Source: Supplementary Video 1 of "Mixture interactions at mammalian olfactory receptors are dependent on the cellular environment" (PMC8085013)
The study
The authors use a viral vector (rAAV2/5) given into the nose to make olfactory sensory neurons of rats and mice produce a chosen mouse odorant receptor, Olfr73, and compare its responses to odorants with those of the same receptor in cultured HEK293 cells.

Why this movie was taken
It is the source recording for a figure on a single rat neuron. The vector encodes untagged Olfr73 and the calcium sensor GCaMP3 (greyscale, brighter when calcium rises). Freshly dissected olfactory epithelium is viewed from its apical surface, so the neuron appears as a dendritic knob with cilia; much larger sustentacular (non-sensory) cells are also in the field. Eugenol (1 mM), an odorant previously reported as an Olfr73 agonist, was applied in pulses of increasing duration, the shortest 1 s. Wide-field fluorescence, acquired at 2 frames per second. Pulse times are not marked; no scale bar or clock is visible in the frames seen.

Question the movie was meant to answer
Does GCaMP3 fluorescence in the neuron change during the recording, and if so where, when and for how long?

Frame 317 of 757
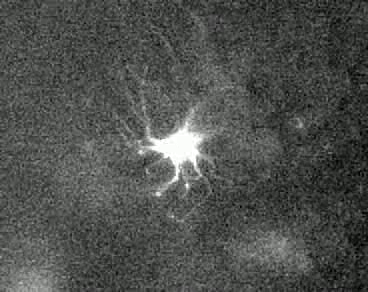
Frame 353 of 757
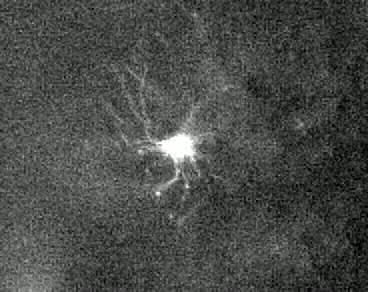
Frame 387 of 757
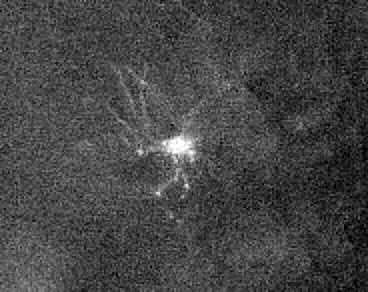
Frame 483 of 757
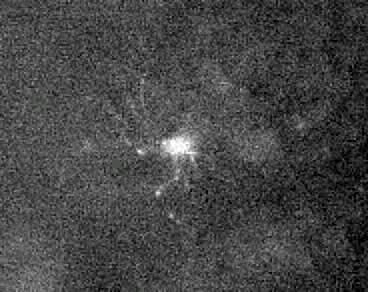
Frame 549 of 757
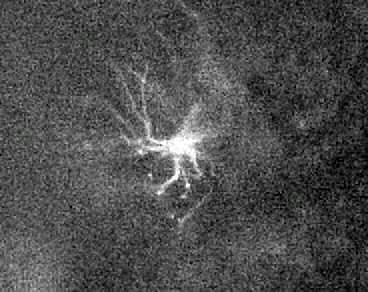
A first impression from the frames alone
A slow, graded, delayed patch follows the neuron's responses and may be a second responder or a deeper part of the same neuron. Seen: the patch is faint or absent at 309, present at 317-325, and fades by 368. It is faint at 549, builds through 557 to 561, stays up to about 593-611, and is weak by 649. The notes record a slight rise in the first response. It shows no comparable transient between responses and rises later than the cilia. Inference: its grading and delay resemble the knob more than the spontaneous sustentacular cells. It could be an out-of-focus knob or the oblique dendrite of this or another transduced neuron, or a supporting cell driven by ATP or by 1 mM eugenol. If supporting, it would be odour-coupled glial-like signalling distinct from the firing neighbours.

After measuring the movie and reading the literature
A blurred patch answers longer odour pulses late
Beside one rat smell neuron, a single blurred patch brightened after two of three odour pulses, slightly later than the neuron, and the movie cannot show whether it is a supporting cell or part of a neuron.

What this movie cannot do comes first. It has no depth stack, no cell-type label, no vehicle pulse and no blocker, so neither the identity of the patch nor what drives it has been tested. It is one patch in one field, clear after two of three pulses.

The patch itself is real. A rat olfactory neuron, seen end-on, answers three eugenol pulses, cilia first and knob about two frames later. About 14 µm to its left a soft round patch rises by 14 and 25 grey levels above its own surround after the second and third pulses, against quiet fluctuations of 0.84. These are its only rises in the trace, and sliding the pulse times reproduces them only within six frames of the truth. A scan of 341 places finds 14 that do this; 13 are this patch. After the 1 s pulse it does not rise above noise, so the first reader's slight first response is not supported as belonging to the patch.

It is late: half height comes 6.4 and 7.9 frames after the knob. That is 3-4 s at the stated frame rate, but about half that by the Fig. 2B time bar. It stays up longer after the longer pulse and decays with the knob.

It is not glare. The profile from knob to patch dips and then rises, and the patch is still climbing while the knob ring falls. The dip also weighs against an oblique dendrite of this neuron.

Its identity is nearly a coin toss. For another neuron: it is silent between pulses, while the three obvious supporting cells fired 6, 7 and 12 times, it follows the knob closely (r = 0.91), and a lower-left blurred object does the same. For a supporting cell: no knob or cilia light up there although a nearby spot is in focus, its size is nearer to such cells, and the pulse that strongly drove the neuron's cilia left it unmoved. I put supporting cell at 40%, another neuron at 38% and the same neuron at 17%. One supporting cell fired after 3 of 3 pulses, but another did so after 0 and the third after 1, so no general odour coupling of supporting cells is claimed.

The mouse movie shows no isolated late patch. The paper's figures and the text passages read do not mention it. Odour-driven purinergic signalling to supporting cells is known from a nuclear readout, and several neurons responding together is ordinary. What remains is a sound, unplotted, single-example observation of modest interest.

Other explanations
(1) Another Olfr73 neuron's dendrite, knob or soma out of focus, about 38%, nearly equal. For: silent at rest, graded, knob-like decay; a second object at lower left behaves alike; many neurons respond in such fields (Fig. 3). Against: no knob or cilia seen; 6-8 frames late; not detected at the 1 s pulse that strongly drove this neuron's cilia.
(2) Oblique dendrite or soma of the same neuron, about 17%. For: late, knob-like; Methods count 'underlying dendrite' in responses. Against: knob-to-patch profile dips before rising (pulse 3: 34.5, 18.8, 22.5, 28.9, 35.3, 49.5, 56.2); about 14 µm sideways with roughly 6 µm of defocus (estimate from NA 0.75) needs an unusual tilt.
(3) Knob glare, about 2%. At 80-100 px from the knob the patch sector reads 42-46, other sectors 5-21 apart from the one holding the lower-right supporting cell. Patch rises 20 to 34 while the knob ring falls 108 to 101, frames 557-563.
(4) Focus, flow or display effects, about 3%. Backgrounds rise 7-10 levels field-wide but the patch exceeds its own surround.

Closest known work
PMC3176191 (opened, passages), nearest: odorants cause P2Y-dependent CREB phosphorylation in sustentacular cells. Same proposed neuron-to-supporting-cell link; differs in being a nuclear phosphorylation readout, not live calcium. Left as new, if the patch is a supporting cell: a single-example live, delayed rise beside a neuron after odour pulses.
PMC6477478 (opened, passages; review): ATP and UTP evoke calcium signals, oscillations and waves in sustentacular cells.
PMC5869921 (opened, passages): microvillous cells respond to ATP and an odour mixture; acetylcholine raises calcium in supporting cells.
PMC8085013 (source, opened): several Olfr73 neurons respond in the same preparation (Fig. 3), so if the patch is a neuron nothing is new.
PMC3444318, PMC10795008 (not opened, abstracts only): ATP release in this epithelium.

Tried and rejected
Glare rejected. Bleaching and diffuse rises handled with a local annulus, whose negative side effects appear as opposite-sign sites. No duplicate decoded frames (minimum difference 7.3). Spot (88,144) as the patch's own knob: no response. Pulse-1 patch response: dropped. Patch as a by-product of the lower-right supporting cell: at that cell's spontaneous events the patch changed -0.02 (433) and +2.3 (675), against 14-25 after pulses. Pulse locking of supporting cells: lower-right 3 of 3 pulses (p = 0.009 uncorrected, about 0.03 for three cells), right 0 of 3, upper-right 1 of 3; suggestive for one cell only, with scattered latencies and quasi-regular firing, so not claimed.

